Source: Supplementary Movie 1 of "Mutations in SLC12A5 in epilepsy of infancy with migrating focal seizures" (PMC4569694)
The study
The authors examine SLC12A5, which encodes the potassium-chloride co-transporter KCC2, in relation to a severe infant epilepsy. They use patient genetics, cultured cells and zebrafish. Zebrafish have two KCC2 genes, KCC2a and KCC2b, and the authors made knockout fish with TALENs.

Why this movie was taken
It is the wild-type (AB strain) control for the behaviour test on KCC2a-KCC2b double knockout fish. At 2 days post fertilization, a mechanical touch is applied to the tail and the response is recorded with a dissection microscope and a high-speed CCD camera. The view is a single greyscale panel with no fluorescent marker. There is no printed clock, scale bar or label; the frame rate and scale are not stated. The dark object at the lower right edge of the first frame is not identified by the paper. Genotype is taken from the caption and file order, as nothing in the frames states it.

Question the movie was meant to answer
What, if anything, does a wild-type fish do when its tail is touched, and how does its body move?

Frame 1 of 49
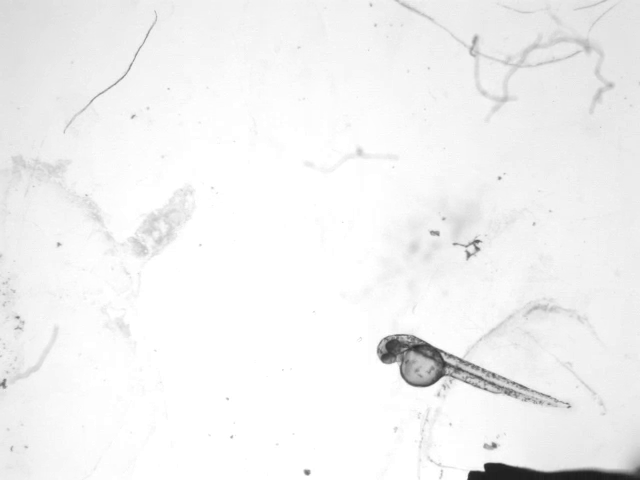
The system is the touch-escape circuit of a wild-type zebrafish at 2 days post fertilization, a stage still fed by its large round yolk, with a pigmented eye and melanophores scattered along trunk and tail. At this age, work in other zebrafish shows that Rohon-Beard sensory neurons in the spinal cord send endings into the tail skin. Touch excites them, and the signal reaches spinal interneurons and hindbrain reticulospinal cells, including the Mauthner neurons. Motor neurons then contract the segmented muscle on one side while commissural glycinergic neurons silence the other, so the body bends and then swims with alternating beats. That inhibition depends on the chloride gradient. KCC2 exports chloride from neurons, so that opening glycine or GABA receptors restrains firing rather than promoting it. This control fish has both KCC2 genes intact, so it sets the baseline for the double knockout.

The fish appears to be at rest before stimulation: its trunk and tail are straight and sharply outlined, with no bend that would signal one-sided contraction. One frame cannot exclude slow movement. The dark object near the tail is probably the touch probe, but it is not touching the skin, so the sensory endings have probably not yet been triggered.

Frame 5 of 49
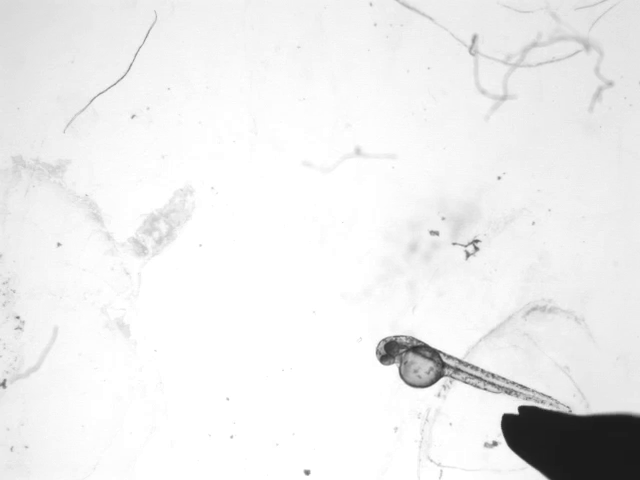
The touch circuit stays silent while the probe approaches, and the fish enters the stimulus from true rest. The dark object advances to the caudal end and now meets or overlaps the tail's edge, which strengthens its reading as the touch probe. Throughout the approach the head, yolk and trunk stay put and the trunk remains straight, so neither side's segmented muscle has contracted visibly. Only the tail tip shifts, very slightly and toward the oncoming probe. A push would have moved it the other way, so water drawn along by the probe is more likely, though a tiny muscle twitch cannot be excluded.

The lack of response to the approach suggests that neither the sight of the probe nor the water it moves is enough to trigger escape here; at 2 days, vision and the lateral line are still maturing in zebrafish. Rohon-Beard endings in the tail skin may now be deformed and starting to fire, although a silhouette cannot prove contact. If they are, the signal has not yet produced a visible bend, so escape has not begun.

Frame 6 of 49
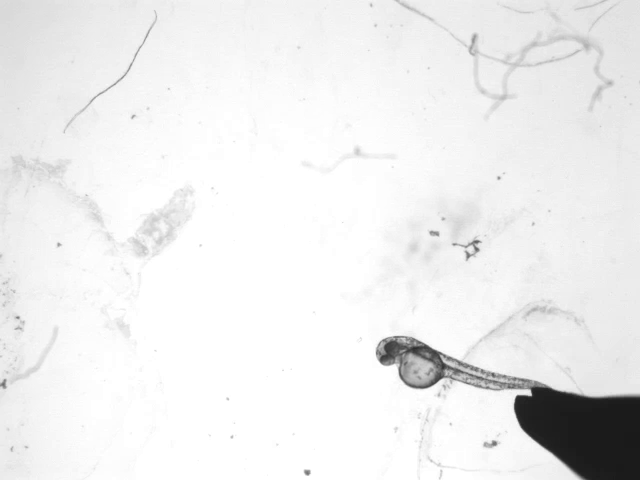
The probe now loads the tail directly, making this the first convincing touch. It has pushed toward the fish's dorsal side, and the caudal half of the body curves along with it, while the head, yolk and front trunk stay where they were. The bend is probably passive: it is greatest beside the probe and follows the probe's direction. The fish also lies roughly side-on, with its yolk below, so the tail is flexing toward its back, whereas escape contractions bend the body left or right. An early active contraction cannot be fully excluded, because the probe hides the tail tip.

The flexible notochord and muscle let the tail yield without dragging the head. Stretched and compressed skin there should be opening mechanosensitive channels in Rohon-Beard endings, probably sending spikes toward the spinal cord and hindbrain. No whole-body bend or forward movement has followed, so any motor command is not yet visible.

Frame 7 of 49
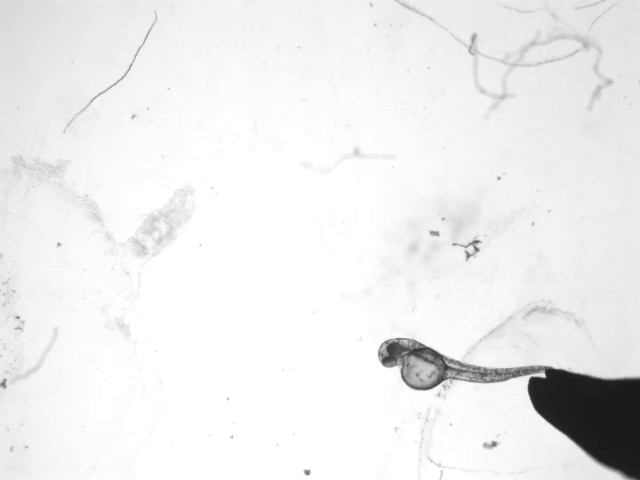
The tail is still being bent by the probe rather than by its own escape contraction. The probe has moved farther toward the fish's back and slightly tailward, and the caudal half curves more deeply with it. The head and yolk shift only slightly, toward the probe, which suggests a passive tug through the body; an escape would be expected to carry the fish away. Weak early muscle tension could be hidden within this imposed curve.

Both eyes seem visible, so the fish probably lies obliquely, and my earlier argument from a strictly side-on view was too strong: some of this curve could be sideways bending. Its match to the probe's path is the better evidence for passive flexion.

The growing strain is probably recruiting more Rohon-Beard endings. Hindbrain and spinal neurons may already be firing, but no vigorous one-sided contraction shows yet. Without a frame rate, this gives no response latency.

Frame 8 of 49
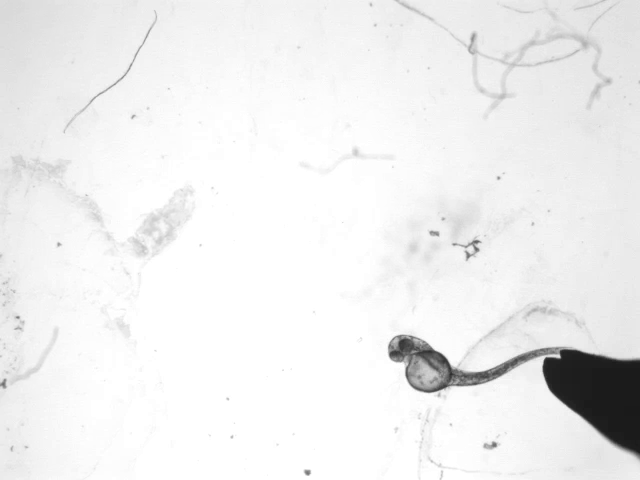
The fish's response now reaches beyond the touched tail, and this may be the start of an active bend, though the probe could still explain much of it. The probe has lifted the tail farther and pulled tailward; the curve extends forward to just behind the yolk, with the end of the tail still following the probe. The head moves tailward more than the yolk does and looks closer to it, which simple towing would not readily produce. The eyes, yolk and trunk also present a different face, so the body has rolled and probably pitched, and foreshortening could mimic a head turn.

If muscle is contributing, descending or spinal commands have probably begun to recruit motor neurons on one side, while glycinergic inhibition restrains the other. My purely passive reading is therefore less secure, but the fish has not broken free or swum away, so escape remains unproven.

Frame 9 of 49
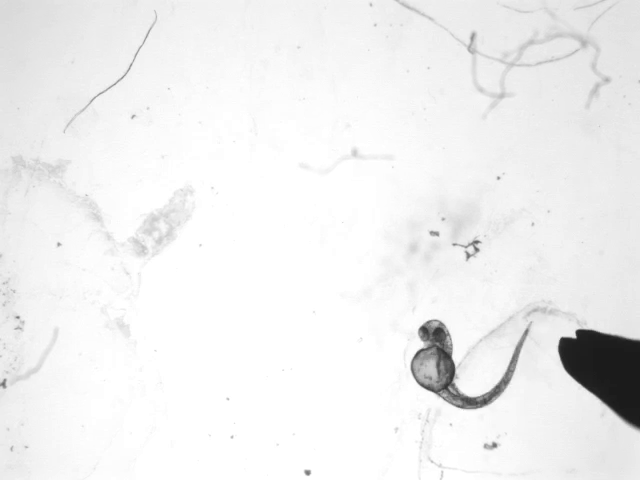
The fish has launched its own escape: muscle along one side of the trunk and tail has contracted almost together, throwing the body into a C-bend. The tail tip is now clear of the probe, yet the body curves more rather than springing straight as a passively bent tail should. Head and tail swing toward the same side, and the earlier S-shape has become one continuous curve. The yolk barely travels, so the fish is mainly turning, with propulsion still to come. This supports frame 8's head movement as the start of the response, although towing and roll may still have contributed.

Rohon-Beard input has probably crossed threshold in the hindbrain escape cells, possibly the Mauthner neuron, driving motor neurons along one side in near synchrony. The clean one-sided curve fits glycinergic silencing of the opposite side, which the KCC2-maintained chloride gradient would support, but this frame cannot test it. The bend developed within one frame interval, whose duration is unknown.

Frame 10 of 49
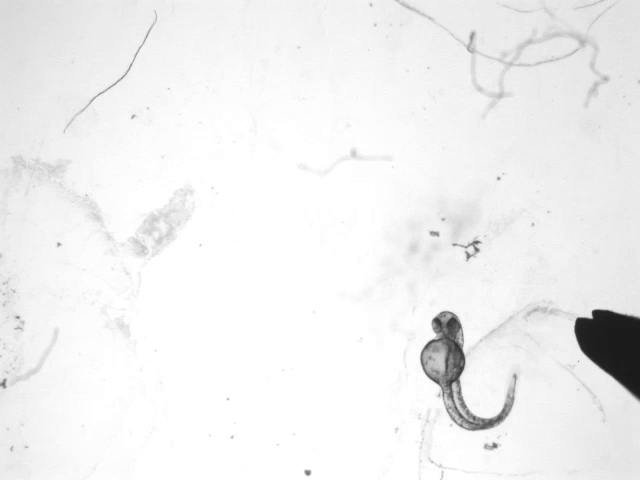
The wild-type fish tightens its escape bend after the stimulus has gone: the trunk and tail close from an open C into a U, with the tail now nearly parallel to the head. The probe is withdrawing well clear of the skin, so it cannot be pulling the tail, which strengthens the case for active one-sided contraction. The head also swings slightly toward the tail's side, while the yolk shifts only a little headward, so the body is still mostly turning.

The trunk just behind the yolk looks straighter and the tightest curve lies farther back, perhaps because contraction is spreading tailward through the muscle segments. The yolk extension now shows beside the trunk on the outer side of the curve, so the body has rolled and projection could alter the apparent bend.

Motor neurons on the inner side are probably still firing, with the outer side held off by glycinergic inhibition. No counter-bend has begun, so alternation remains untested.

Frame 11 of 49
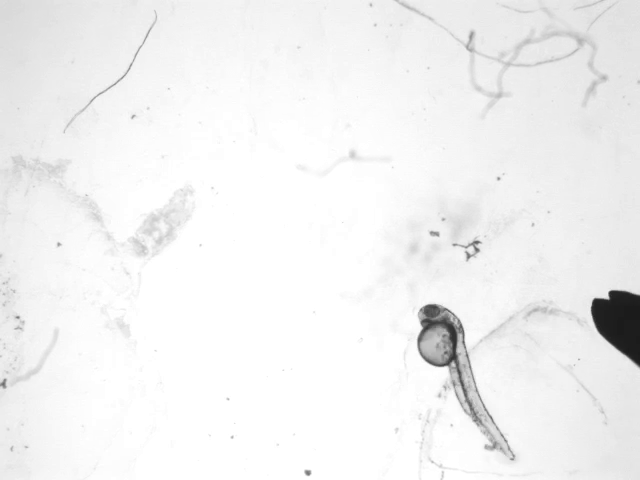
The fish unwinds its escape bend and begins to travel: the U of the previous frame opens into an almost straight trunk, with the tail swept back from beside the head to trail behind the yolk. The first side's motor burst has therefore probably ended. A slight curve toward the original side remains in the tail, so the body has not visibly crossed into a counter-bend.

Elastic recoil of the notochord and muscle could open the body, but motor neurons on the opposite side are probably firing too, since the tail sweeps the whole way back within one frame interval. The yolk moves headward by less than half its diameter, fitting a first push against the water as the tail sweeps.

The fish has also rolled to show one eye and its flank, so some sideways curve may be hidden along the line of sight, and the apparent head turn is partly the natural flexure over the yolk. Orderly left-right alternation, where KCC2-dependent inhibition matters, is still unproven.

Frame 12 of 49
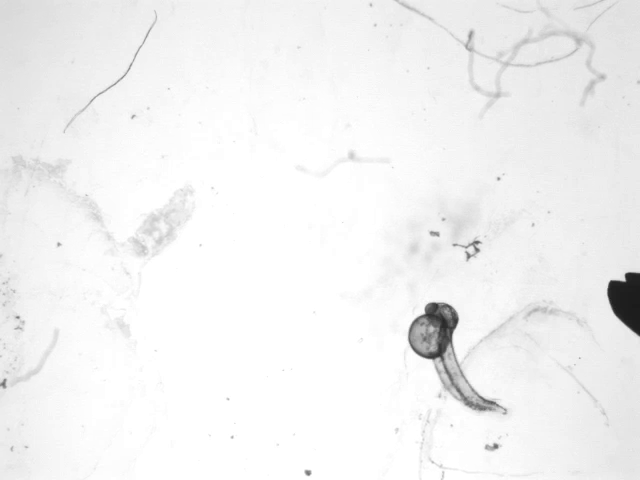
The fish bends its tail again, so it is producing more than one movement after a touch that has ended. The tail, which trailed almost straight, now curls from behind the yolk toward its tip, while the probe keeps retreating well clear and cannot be pulling it. Recoil would straighten the body rather than curve it, so trunk motor neurons are probably driving a fresh contraction.

In the image, the curve opens toward the same side as the first bend, so this is not a clear counter-bend. However, the body has rolled again, with the head now partly behind the yolk and the tail looking shorter, so left and right muscle cannot be assigned confidently. A quick opposite beat could also have fallen between frames.

The yolk advances only about a quarter of its diameter, mainly headward and away from the probe, so thrust is still weak. Spinal rhythm circuits may be starting to swim, but KCC2-dependent alternation remains untested.

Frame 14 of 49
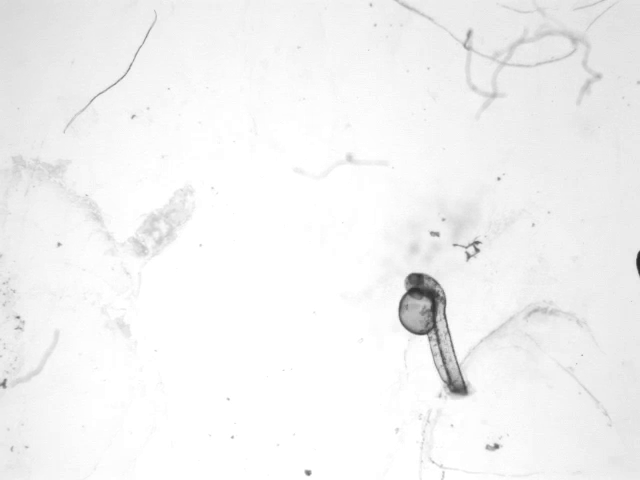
The fish keeps stroking its tail, now probably toward or away from the viewer, so it is repeating movements as swimming requires. The tail first looks almost straight behind the yolk, but it still shows only about three quarters of its resting length, so part of the previous bend is probably hidden along the line of sight rather than fully released. The trunk then looks straight but ends short, at little more than half its resting length, in a dark, blunt tip with a hazy rim, as expected if the caudal end is seen nearly end-on. The body has rolled side-on, with the yolk to one side and one eye evident, so left-right bends now lie along the line of sight.

The yolk barely moves at first, then advances headward by about half its diameter as the tail foreshortens. That stroke therefore seems to produce more thrust than the previous one, with the probe almost out of view.

Spinal rhythm circuits are probably driving successive motor bursts without further touch. This may be the counter-bend, which would fit commissural glycinergic inhibition, but its side cannot be read, so left-right alternation remains unproven.

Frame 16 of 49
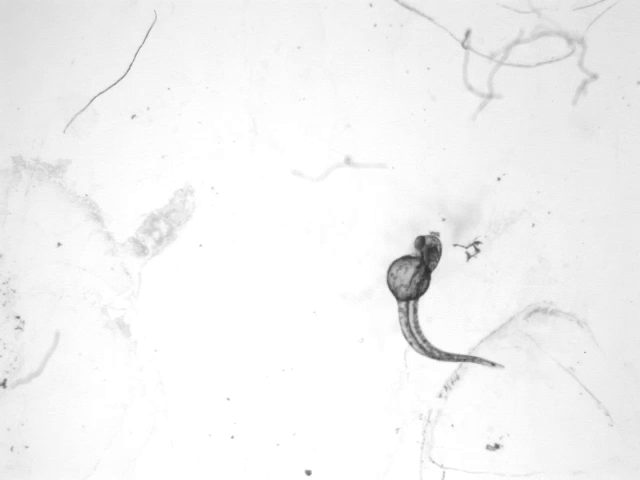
The fish now swims with a body wave, the clearest sign so far that its two sides are taking turns. The trunk and tail first form an S, curving one way behind the yolk and the opposite way near the tip. The forward curve then spreads through most of the tail, leaving only a slight reverse bend at the tip. This is what a bend travelling tailward should look like. Tailward waves push water backward, and the yolk advances headward by most of its diameter, faster than during the early escape bend. The tail's return to full length supports foreshortening in frame 14.

Spinal circuits are probably activating successive muscle segments with a delay, while commissural glycinergic inhibition holds off the opposite side at each level. This fits a working KCC2-maintained chloride gradient but does not measure it. Water drag could bend the flexible tip passively, and the body rolls again, so left and right remain uncertain. The probe has left view, so the circuit is sustaining this movement without further touch.

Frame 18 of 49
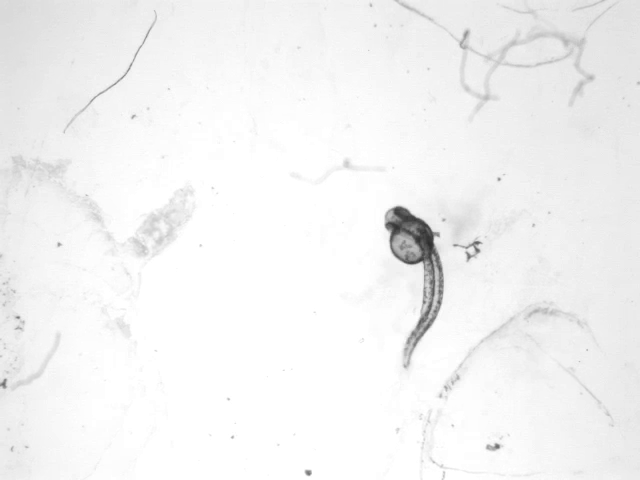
The fish now makes a clear counter-bend, the best evidence so far that its left and right muscles take turns. The trunk just behind the yolk reverses first while the rear tail keeps its old curve. The new bend then takes over most of the body, leaving only a slight opposite curve near the tip, and the head swings toward its concave side. A roll large enough to mirror the bend should also have carried the yolk across the trunk, but it stays on the same side, so the left-right ambiguity I stressed earlier is much reduced. Recoil alone should straighten the body, not curve it the other way.

Spinal circuits are probably activating the newly shortened side from front to back, while commissural glycinergic neurons quiet the side that has just finished. This is the alternation expected when KCC2 keeps neuronal chloride low, though behaviour alone does not measure chloride. The yolk advances headward by most of its diameter, so the alternating strokes are producing sustained thrust.

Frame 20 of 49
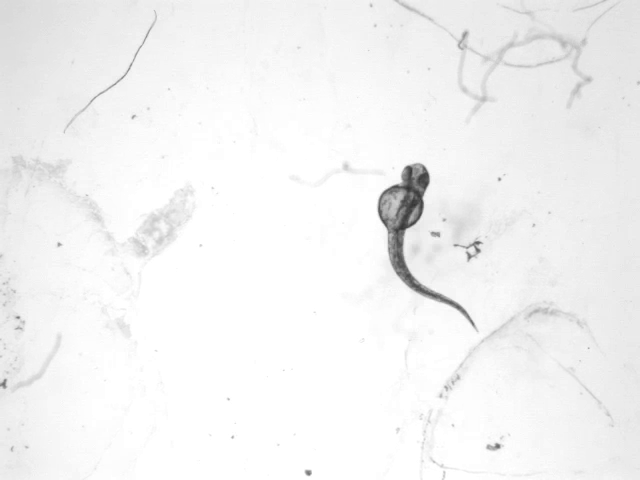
The fish completes another reversal of its body wave, which strengthens the case for alternating left and right contraction. The old bend first moves into the rear tail while the front trunk straightens and begins to curve the other way. The opposite curve then occupies most of the body, leaving only a small reverse bend near the tip, and the head swings with the newly concave side. Both eyes stay visible and the trunk axis lies across the yolk during this reversal, so roll explains it poorly. It is cleaner evidence than frame 18, where the fish lay more obliquely and my confidence was somewhat too high.

The yolk advances by nearly another diameter at a fairly even pace, long after touch ended, so spinal rhythm circuits are probably sustaining the swim. Commissural glycinergic neurons probably silence each side in turn, as expected with KCC2 working, though the bends cannot report chloride. A beat could still be missed between frames, so this gives no reliable beat rate.

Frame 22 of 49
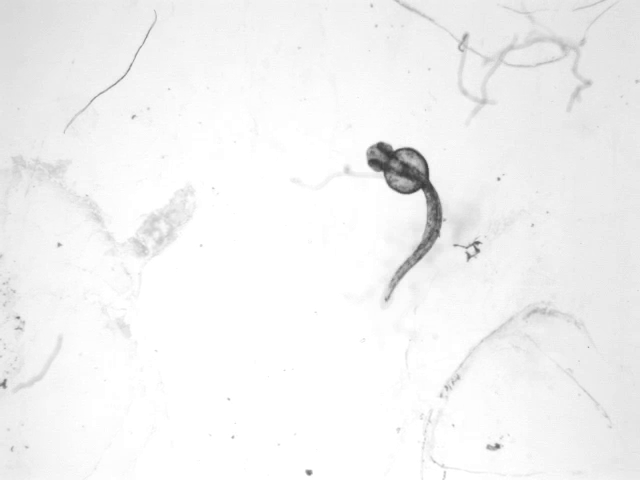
The fish makes the next half-beat of its swim, again reversing the bend from front to back. The trunk behind the yolk curves the new way first while the old bend is confined to the rear tail. The new curve then takes most of the body, leaving a slight reverse bend near the tip. This follows directly on the opposite bend of frame 20, with both eyes still in view, so left-right alternation is now well supported across successive strokes.

The head swings roughly 80 degrees toward the newly shortened side, while the yolk advances by most of its diameter at an even pace, partly across the new heading. That is probably the large side-to-side yaw of a short fish with a heavy yolk, though a steering turn is possible; the next beat should distinguish them.

Spinal rhythm circuits are probably still handing activity across the midline, with glycinergic neurons restraining the lengthening side. The tail's pale fin fold shows beside the tip, so the tail has probably twisted and its exact curvature is uncertain.

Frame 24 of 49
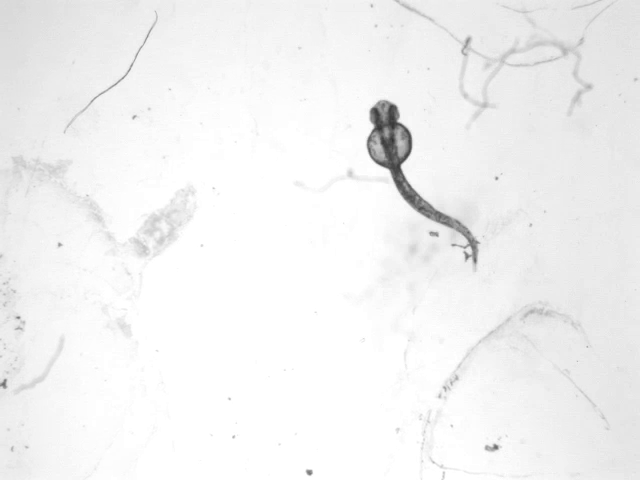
The fish hands its swim back to the opposite side, and this handover catches the wave in transit. The front trunk straightens while the old bend tightens in the rear tail. The front trunk then curves the other way, leaving the old bend only near the tip. Spinal circuits are thus probably activating the newly shortened side at the front while the other side's activity finishes farther back. Glycinergic inhibition would have to hold each side off locally, segment by segment, though elastic lag of the tail could contribute to the rear curve.

The head swings back by roughly 50 degrees, which favours beat-by-beat yaw over a steering turn in frame 22. Both eyes now sit symmetrically with the trunk over the midline of the yolk, so these bends are truly sideways.

The yolk advances about two-thirds of its diameter. The reversal has spread less far than in the previous two-frame steps, so the rhythm may be starting to slow, but one half-beat cannot establish that.

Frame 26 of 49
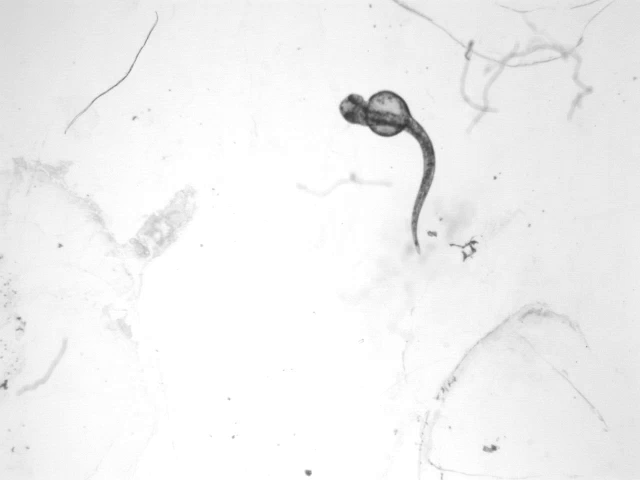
The fish completes another stroke, with the bend travelling down the body and the opposite side shortening behind it. The curve that occupied the front trunk first shifts into the rear tail, while the body at the yolk already turns the other way. The tail then sweeps across and the new curve takes most of the body, leaving only a small reverse bend near the tip. This does not support the slowing I raised at frame 24. Spinal circuits are probably still passing activity tailward, with glycinergic inhibition restraining the lengthening side.

The head swings roughly 70 degrees toward the newly shortened side, the same side as in frame 22, and ends only about 10 degrees beyond its heading there. Most of the swing is therefore beat-by-beat yaw; a small net turn, perhaps from stronger motor drive on that side, may be beginning, but so small a difference cannot establish it. The yolk advances about two-thirds of its diameter, largely along the old heading, so momentum is carrying the heavy front body across its new direction.

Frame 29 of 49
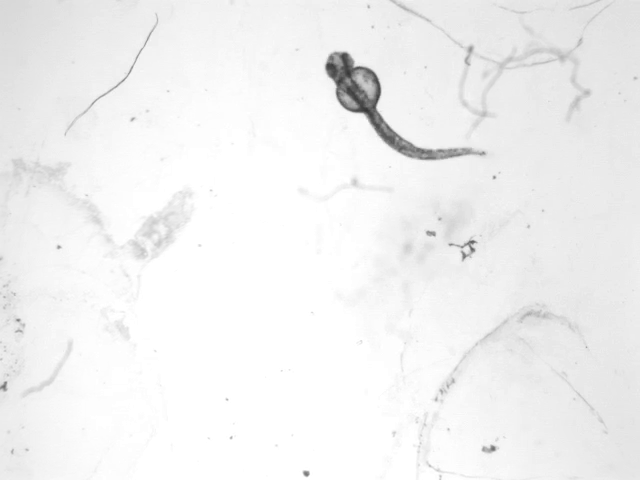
The fish makes its next half-beat and again hands contraction to the opposite side. The old bend first tightens in the rear tail while the trunk behind the yolk straightens. The front trunk then curves the other way, and finally the new bend takes most of the body, leaving the tip slightly lagging. Motor bursts are probably still passing tailward, with glycinergic inhibition restraining each lengthening side, although water drag may help hold back the tip.

A comparable reversal now takes about three frame intervals rather than two, and the yolk advances less per frame at first before recovering. The rhythm may therefore be slowing, as raised at frame 24; if so, excitatory drive to the spinal circuit could be fading, but one half-beat sampled this coarsely cannot show it.

The head swings only about 40 degrees back after the previous 70-degree turn, and the yolk's path bends roughly 30 degrees toward the same side compared with the preceding cycle. A net turn toward that side is therefore now visible in the travel as well as the head, whether from uneven motor drive or the drag of a slightly rolled, yolk-heavy body.

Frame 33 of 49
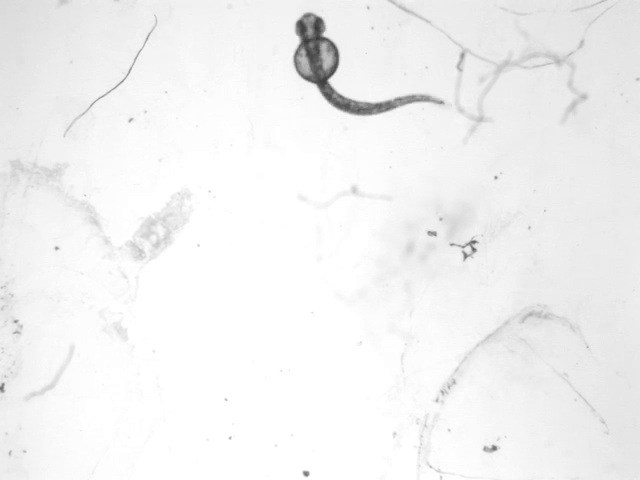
The fish completes about one full swimming cycle, contracting one side and then the other. As the old bend runs into the rear tail, the front trunk straightens and then curves the opposite way. That new bend in turn passes tailward while the front trunk recovers the original curve, leaving a slight reverse bend near the tip. Both half-beats fit into little more than four frame intervals, so the slowing I raised at frame 29 is not supported. Spinal rhythm circuits are probably still trading activity across the midline, with glycinergic inhibition ending each side's turn.

The yolk advances evenly but only slightly more than one diameter in total. That is less per beat than around frame 20 but no less than in the last interval, so thrust has fallen while the rhythm persists.

The head swings roughly 40 degrees one way, then about 65 back, reversing the earlier imbalance, and the yolk keeps to within about 5 degrees of the course it took in the last interval. The net turn has therefore stopped and the fish holds its new course, which fits a brief steering adjustment better than a lasting difference in motor drive between the sides.

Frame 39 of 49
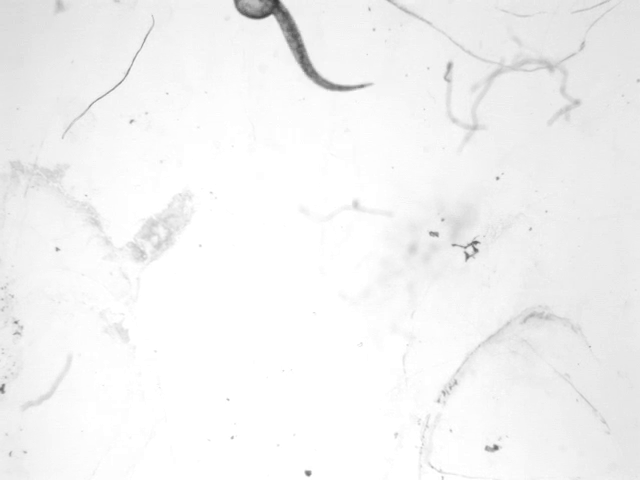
The fish keeps swimming on its own rhythm, completing a little more than one further cycle. The bend held at frame 33 passes into the rear tail while the front trunk reverses, and the opposite curve then takes over nearly the whole body. The original curve next returns behind the yolk and runs tailward in turn. By the current frame it occupies the rear tail, and the front trunk may be starting to reverse again. Spinal circuits are probably still exchanging activity across the midline, as working KCC2-dependent inhibition would allow.

Matching body shapes recur after about five frame intervals rather than four, so the rhythm may be easing as excitatory drive fades, though coarse sampling could account for one interval. The yolk still advances evenly, by almost two diameters in all, so the drop in thrust I suggested at frame 33 has not visibly continued.

The head and most of the yolk have now left the field, carried out by continued swimming, so head yaw and the end of the bout can no longer be fully followed.

